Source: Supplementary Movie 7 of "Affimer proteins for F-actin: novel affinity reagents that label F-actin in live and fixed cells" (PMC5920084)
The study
The authors test small synthetic binding proteins (Affimers), selected against F-actin, as labels for the actin cytoskeleton in live and fixed cells, and compare them with the existing live-cell probes Lifeact and F-tractin.

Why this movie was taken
It is one of a set of fluorescence recovery after photobleaching (FRAP) recordings, one per probe. The supplement lists this one as TdTomato-F-tractin, an actin-binding peptide from inositol 1,4,5-trisphosphate 3-kinase A fused to the red fluorescent protein Td-tomato, in a live COS-7 cell at 37 °C. The main text numbers some movies in a different order, so the probe is not fully certain. A single channel is shown in greyscale; brightness reports the probe. The red rectangle marks the area bleached with full laser power, near the cell membrane. Zeiss LSM 880 confocal; the clock (min:s.ms, top left) runs from 0 to 1:58.826 over 118 frames, about 1 s apart. Scale bar (top right) 2 µm.

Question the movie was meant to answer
After bleaching, how does the fluorescence inside the rectangle change over time, and at what rate does the probe exchange on F-actin?

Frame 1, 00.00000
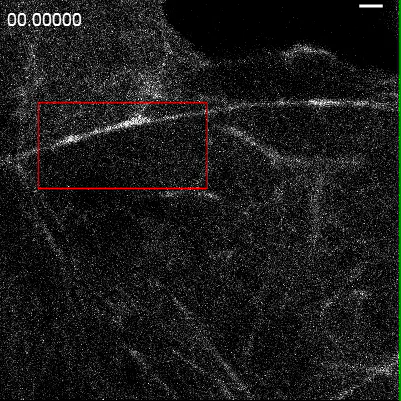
This COS-7 cell builds its edge from actin filaments: a thick bundle arcs just inside the margin, with a thin strip of cytoplasm beyond part of it ending at cell-free space, and fainter straight bundles, probably stress fibres, run through the interior. In such cells, myosin II and crosslinkers generally hold bundles under tension while their actin is replaced slowly; in stress fibres the time constant is about 5 minutes [PMC9639824]. The probe, listed as TdTomato-F-tractin, makes filaments visible by binding reversibly to their sides, so each filament carries a changing population of bound molecules supplied from a diffusing cytosolic pool.

Bleaching will destroy fluorescence in the rectangle, about 14 by 7 µm, without necessarily removing the actin. Any return must then come from unbleached probe diffusing in and replacing bleached molecules on filaments, or from new filaments assembling or moving in. Fast return on a bundle that stays in place would favour probe exchange over actin turnover.

The cell appears to be in its pre-bleach state. The arc is continuous through the rectangle but unevenly labelled: two dense patches, one where a branch of diffuse actin signal joins it and one farther along, carry about twice the label of the unbleached arc, while the stretch nearest that arc is thin and no brighter than it. The patches probably contain more filaments. The weak haze between bundles probably combines unbound probe with fine, unresolved actin meshwork. One frame cannot yet show movement or exchange.

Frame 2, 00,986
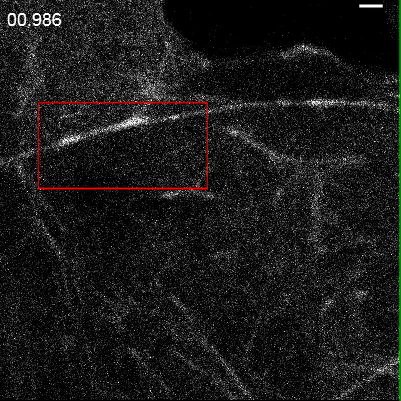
The cell did not visibly change over this second, and the bleach has not yet happened: the marginal arc keeps its position and strong labelling inside the rectangle, and the interior bundles stay in place. The small differences in brightness along the arc are no larger than the photon noise between two such dim scans.

This steadiness does not mean the bound probe is static. If molecules leave the filaments as often as others bind, total brightness stays constant however fast they exchange, and only bleaching one population can expose that traffic. The pair of frames gives a useful baseline. The arc is not sliding or disassembling noticeably within a second, and one scan causes no obvious loss of signal, so a sudden drop confined to the rectangle could be assigned to the bleach. One second is too short to rule out slower filament turnover or drift over the two-minute recording.

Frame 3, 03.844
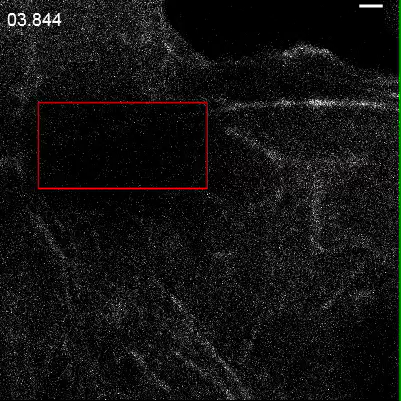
The bleach has destroyed the probe's fluorescence in the rectangle, leaving about 5% of the bundle's label and little more of the surrounding haze. The actin there probably survives: outside, the arc keeps its course and its brightest stretches stay in place, with no sign of the recoil expected if a tensed bundle had been cut. The hidden segment itself cannot be checked until label returns.

Signal has also faded well beyond the rectangle. The haze is down by more than half in the first micrometre or so and still by about a quarter at 3 to 5 µm, and the short bundle just below, the diffuse actin branch above and the adjoining ends of the arc are all weakened. This gradient suggests that mobile probe was bleached as it passed through and then spread, although stray laser light could add to it. A second zone, unmarked and roughly 14 µm deeper in the interior, has lost almost 90% of its signal too, including the bundle crossing it. It was probably bleached at the same time, so the cell's fluorescent pool has been drained in two places.

Only sparse signal remains inside, so little unbleached probe has arrived yet, or this scan simply follows the bleach too closely.

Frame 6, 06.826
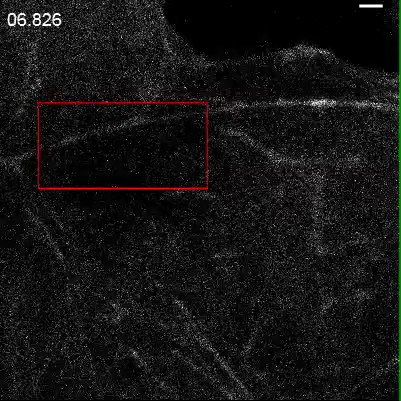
The marginal bundle survived the bleach and is already taking up fluorescent probe again. Its hidden segment reappeared within about a second, on its original course, and by now carries roughly a quarter of its former label. Each part has regained about the same share of what it had: both dense patches, the stretch between them and the thin end nearest the bright unbleached stretch, which only looks emptier because it held less label to begin with. Actin sliding in from the unbleached arc would fill the near end first, so this even return favours unbleached probe arriving through the cytosol and binding along existing filaments as bleached molecules leave. Actin itself is replaced in stress fibres over minutes [PMC9639824], too slowly for this, although some fluorophores recovering from a reversible dark state could contribute.

Haze has returned to more than a third of its former level on both the marginal and the interior side of the bundle, so probe in the cytoplasm is running ahead of probe on the filaments. The interior side stays darkest because it was dimmer before. The short bundle below the rectangle and the second bleached zone are also regaining label. The earlier near-empty scan therefore mostly reflected its closeness to the bleach.

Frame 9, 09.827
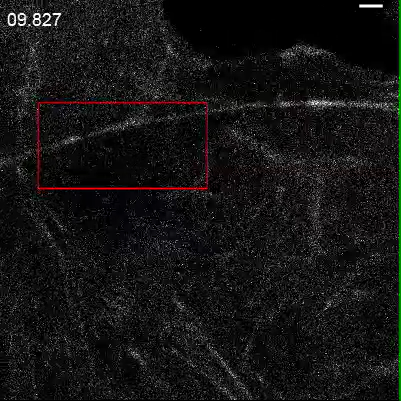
The marginal bundle keeps swapping bleached probe for fluorescent probe, about six seconds after the first post-bleach scan. Its segment inside the rectangle has regained close to 40% of its former label, and the thin end nearest the brightest unbleached stretch is at least as far along as the rest, now a thin line joining the arc outside. The two dense patches look strongest because they held most label before, probably on more filaments, rather than because they refill faster. The bundle has not visibly shifted, and no bright front moves in from either end, which further favours binding from the cytosol over sliding actin.

The surrounding haze is back to about half, still ahead of the bundle. The cytoplasm on the interior side looks dim mainly because it was dim before. If filaments only mirrored the free pool they would keep step with it, so their lag suggests that bound molecules leave over seconds. The pool is itself still refilling, so this is not yet a pure unbinding rate. The short bundle below the rectangle is faint, holding about half of its former contrast.

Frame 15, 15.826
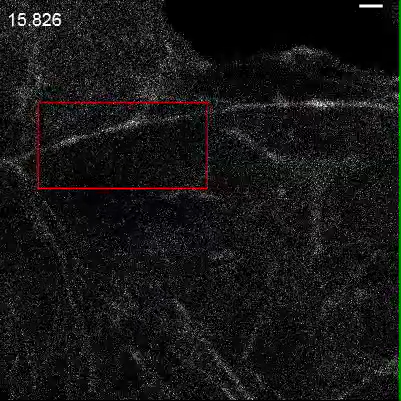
The marginal bundle goes on exchanging bleached probe for fluorescent probe. About 12 seconds after the first post-bleach scan it carries about half of its former label, forming a brighter, more continuous line through the rectangle. The gain over these six seconds is smaller than in the six before, as expected when fast arrivals come first and replacement of bound bleached molecules then sets the pace.

The cytoplasm has regained about two thirds of its haze, on the marginal and the interior side alike, so the free pool still leads the bundle while remaining short of its starting level. Slow release from filaments and a locally depleted pool probably both hold the bundle back. The thin end nearest the brightest stretch looks faint and broken only because it is sparsely labelled; its share regained is no lower than that of the dense patches. The bundle holds its course and still shows no inward-moving front, again arguing against sliding actin. The short bundle below the rectangle is clearer again, which fits recovery from the bleach halo.

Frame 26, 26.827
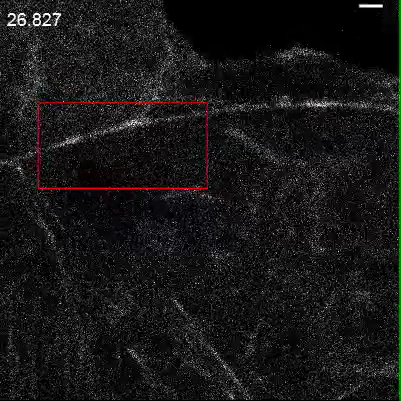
The marginal bundle is now in the slow phase of probe exchange. About 23 seconds after the first post-bleach scan it has about 60% of its former label, only some ten percentage points more than 11 seconds ago. The haze around it has reached roughly three quarters, so the bundle still trails the free pool. The two dense patches already match the brightest unbleached stretch, but they held about half as much label again before the bleach. They have stayed in place, and the thin end has kept pace. Returning probe therefore seems to be refilling sites on a largely retained bundle, although subunit turnover within it would not show.

The short bundle just below the rectangle has nearly its former contrast, confirming recovery in the halo. Cytoplasm on the interior side remains dim, as it was before bleaching, probably because it is thin or poor in fine actin. Whether the remaining deficit reflects slowly exchanging probe or a depleted pool is still open.

A small patch of actin signal has meanwhile built up on the marginal side of the unbleached arc, where none stood out before the bleach. It has brightened over successive scans since about 10 to 15 seconds, so filaments are probably assembling or gathering there, apart from the exchange in the rectangle.

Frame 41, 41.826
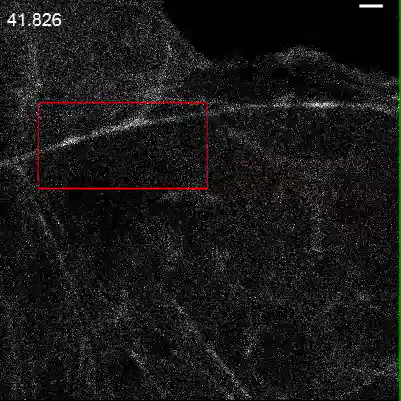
The marginal bundle is approaching a steady state in which fluorescent probe binds about as often as it leaves. About 38 seconds after the first post-bleach scan it has about 70% of its former label, up some ten percentage points in 15 seconds, and the haze around it has levelled off at 80% or a little more. The dense patch farther from the branch is now brighter than any part of the unbleached arc, as it was before the bleach, and the thin end has recovered by the same share as the patches. With most easily replaced molecules apparently exchanged, any further rise probably depends on tighter-bound probe or slow resupply from a pool that two bleached zones have reduced.

The bundle has kept its course to within about 0.2 µm and its dense patches, so label is still being replaced on a retained structure. Interior cytoplasm remains dim in a patch below the rectangle that was dim before the bleach, which favours thin or actin-poor cytoplasm over lingering depletion.

The oblique bundle just beyond the rectangle and the strands joined to it have faded steadily over the last 20 seconds or so. They may be losing filaments or leaving the optical section. The small actin patch on the marginal side of the arc persists.

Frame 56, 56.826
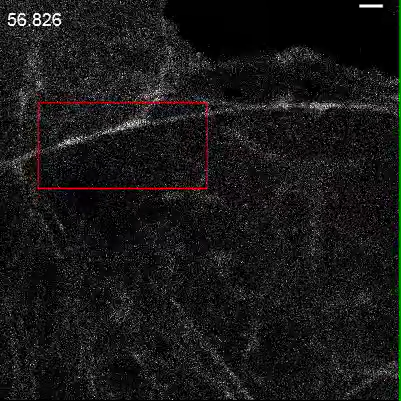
The marginal bundle appears to have reached a near-steady state, with little visible net gain of fluorescent probe between about 38 and 53 seconds after the first post-bleach scan. The two dense patches hold their places and brighten or dim mainly from scan to scan. Binding and unbinding presumably continue, but most arrivals now replace molecules that are already fluorescent, so brightness no longer reveals the traffic.

The bundle has levelled off at a little over 70% of its pre-bleach label. The thin end shares this level with the rest, so the shortfall is not a local loss of filaments there. A slowly exchanging fraction of probe could leave such a deficit, but so could a smaller fluorescent pool, since the unbleached arc is also about a tenth below its starting level. Measured against that arc, the bundle has recovered by roughly 80%. The brightest unbleached stretch looks slightly weaker in the latest scans, so no single patch is a safe reference. The small actin patch on the marginal side of the arc is still present, and the oblique bundle and its strands remain faint.

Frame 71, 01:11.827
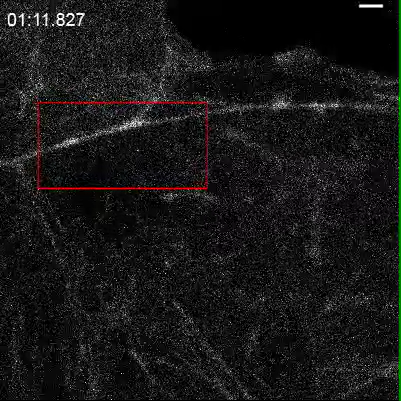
The marginal bundle stayed near its steady state, about 68 seconds after the first post-bleach scan, at a little under three quarters of its former label. Only the patch at the diffuse branch has crept up in the last 15 seconds or so, possibly because the branch, which was caught in the bleach halo, is still regaining label as well. The plateau elsewhere has now lasted some 30 seconds, much longer than the main rise, so the readily exchanging probe has probably equilibrated with the cytosol. Any remaining bleached, bound probe must leave too slowly to show here.

Both dense patches are about half as bright again as the strongest unbleached stretch, close to their relation before the bleach, because that stretch has itself dimmed by about a quarter. This points to fairly complete exchange within a cell that is losing fluorescence, probably through repeated imaging. The patches have kept their places, which argues against the bundle sliding. The thin end is dim but has recovered as far as the rest.

The small actin patch on the marginal side of the unbleached arc is now at its strongest, about 1 µm long, suggesting a local assembly or gathering of filaments.

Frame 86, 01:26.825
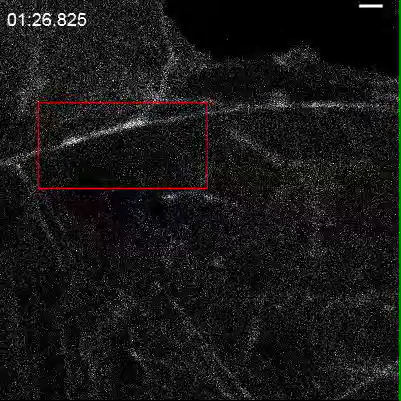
The marginal bundle holds its exchange plateau, about 83 seconds after the first post-bleach scan, at about three quarters of its former label, with little net gain for some 45 seconds. The unbleached arc has begun to dim over the last scans, and the interior haze with it, so a constant level on the bundle means that its share of the remaining fluorescence is still rising slightly. The two dense patches keep their places, and the thin end has recovered to nearly the same extent.

The cytoskeleton around this stable bundle is changing. The oblique bundle just beyond the rectangle, clear before the bleach and faint some 30 to 40 seconds ago, is becoming distinct again together with the strands joined to it. The end nearest the rectangle lay in the bleach halo, but the bundle had recovered from that by about 15 seconds and faded afterwards, so delayed probe return does not explain the present change. Filaments may be gathering or aligning there, or a small height change may have carried these structures out of the optical section and back. A small shift in height would also alter the arc's brightness, so it must be used cautiously as a reference. The small actin patch beside the arc persists but is past its brightest.

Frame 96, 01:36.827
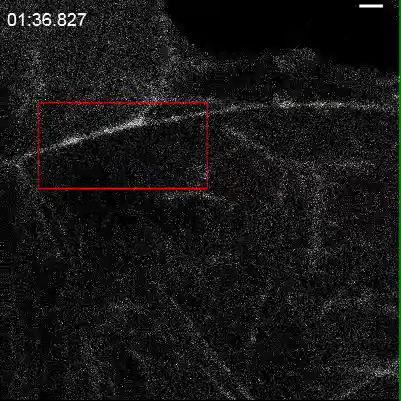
The marginal bundle remains at its exchange plateau, about 93 seconds after the first post-bleach scan. Its two dense patches hold their places without net gain, and the thin end has recovered as far as they have. Fluorescent probe therefore probably still binds about as often as it leaves, on a bundle that is not visibly moving.

The actin network beside it has regained much of its pre-bleach look. The oblique bundle continues into a strand running roughly parallel to the arc, and a broader, diffuse strand leads inward from near their junction; all three were present at the start and had faded together. At the same time the nearby unbleached arc has lost label, its brightest stretch now being little more than half as bright as before the bleach, and stress fibres deeper in the interior have weakened. Structures brightening and dimming side by side favour a slow change in the height of the cell relative to the optical section, on top of general bleaching, over new assembly of the strands. Local filament gain under myosin tension remains possible. The small actin patch on the marginal side of the arc is now fading as well.

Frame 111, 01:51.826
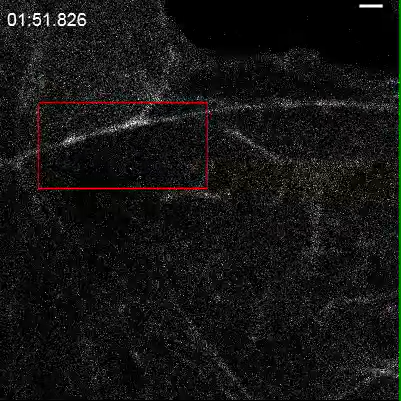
The marginal bundle keeps about 70% of its former label about 108 seconds after the first post-bleach scan, barely below its plateau, while the rest of the cell fades faster: the unbleached arc is down by more than a third and the interior haze by about a fifth from the start. Relative to that arc the bleached segment has fully caught up. Probe that exchanges within seconds to tens of seconds has probably equilibrated, and any fraction that turns over more slowly must be small or hidden by the general fading. The two dense patches remain in place.

The brightest patch of the unbleached arc has dropped to about half its starting level, while the oblique bundle nearby has grown sharper. General bleaching by repeated scans would dim both, so the oblique bundle is gaining or aligning filaments, or has settled further into focus, and the arc patch may be losing filaments or leaving focus. A local height change fits both. It makes this one patch a poor reference for recovery; a longer stretch of arc would be safer, though not ideal. The small actin patch beside the arc has disappeared after about 90 seconds, so it was a transient structure.

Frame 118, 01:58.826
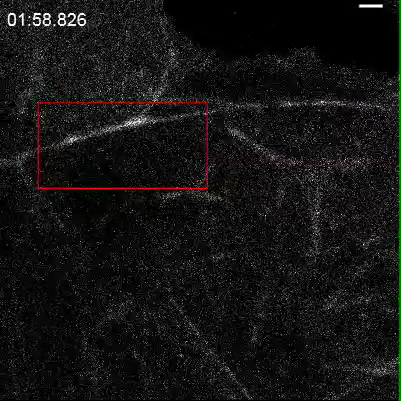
The marginal bundle ends the recording with nearly 70% of its former label, about 115 seconds after the first post-bleach scan, slightly below its plateau as the whole cell dims. Its two dense patches hold their places, and the thin end has recovered by the same share as the rest.

Over the whole movie, label returned with a half-time of about 9 seconds and levelled off by about 40, evenly along a bundle that kept its course. This fits probe repeatedly leaving and rebinding retained filaments, with refilling of the cytosolic pool, which took a similar time, contributing to the rate. Against the unbleached arc recovery appears essentially complete, but that reference has itself lost more than a third of its label, so a small slow fraction cannot be excluded. Subunit turnover within the bundle remains unseen.

The brightest unbleached stretch stays at about half its starting brightness, so its weakening is lasting rather than flicker. The thin stretch beside it has been sparse for about 20 seconds and looks like a gap here; it was also thin at the start, so breakage is not shown. The oblique bundle and its inward strands persist without clear further growth.

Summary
This COS-7 cell holds a thick actin bundle just inside its margin. The probe, listed as TdTomato-F-tractin, marks such bundles by binding and leaving filaments, drawing on a diffusing cytosolic pool. At 0 to 1 s the bundle was continuous and steady, with two dense patches and a thin end. The bleach, between 1 and 3.8 s, removed about 95% of its label in the rectangle and weakened the haze for several micrometres around. A second, unmarked zone about 14 µm deeper in the cell was bleached too. The arc outside kept its course with no recoil. The hidden segment reappeared within about a second along its original path. It regained a quarter of its label by 6.8 s, about half by 15.8 s and about 70% by 41.8 s, then stayed near that level until a slight late decline. All parts recovered by similar shares, and no front moved in from the ends. Unbleached probe therefore most likely arrived through the cytosol and replaced bleached molecules on a retained bundle. Actin in stress fibres turns over in minutes [PMC9639824], too slowly to explain the main rise, but subunit turnover within this bundle cannot be seen.

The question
Largely answered for the apparent rate. The bundle's label returns with a half-time of about 9 s, an apparent rate near 0.08 per second, and levels off at about 72% of its starting value. Half of that plateau is reached about 6 s after the first post-bleach scan. The surrounding haze recovers with a half-time of 5 to 8 s and stays ahead of the bundle. Supply by diffusion therefore limits the rate together with release from filaments, and true unbinding is probably faster than the apparent rate. The missing quarter is not proof of an immobile fraction: unbleached actin and cytosol also dim, and against the unbleached arc recovery is about 80% at 42 to 60 s and complete by the end. That arc changes for its own reasons, so the final figure is uncertain. Two bleached zones, the halo, possible height change and one cell limit the result, and the probe's identity is not fully certain.

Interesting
1. The oblique interior bundle and the strands joined to it are clear at 0 s, fade together to a minimum at about 50 to 60 s and are clear again by 1:58.8, while the arc and interior stress fibres dim late. The bundle and strands also drift inward by 0.15 to 0.2 µm and partly return. A slow change in cell height or focus is the likeliest cause, with moderate confidence; loss and regain of filaments is the alternative. Fast z-stacks with a membrane marker would separate them.

2. A small actin-rich patch, about 1 µm long, builds up on the marginal side of the unbleached arc from about 10 to 15 s, peaks at about 70 s and is gone by about 1:45. It could be a short-lived assembly site or a ruffle base. Confidence is high that it is real, low on its identity. Imaging Arp2/3 or clathrin, or adding CK-666, would test this.

3. The lobe at the cell edge loses its sharp, actin-rich rim over the movie, to about a third of its starting brightness, and its crest retreats by about 0.3 µm while the bundle behind it stays put. A ruffle or protrusion may be relaxing independently of the bundle; moderate confidence. Imaging unbleached control cells with a membrane marker would check for light effects and focus change.

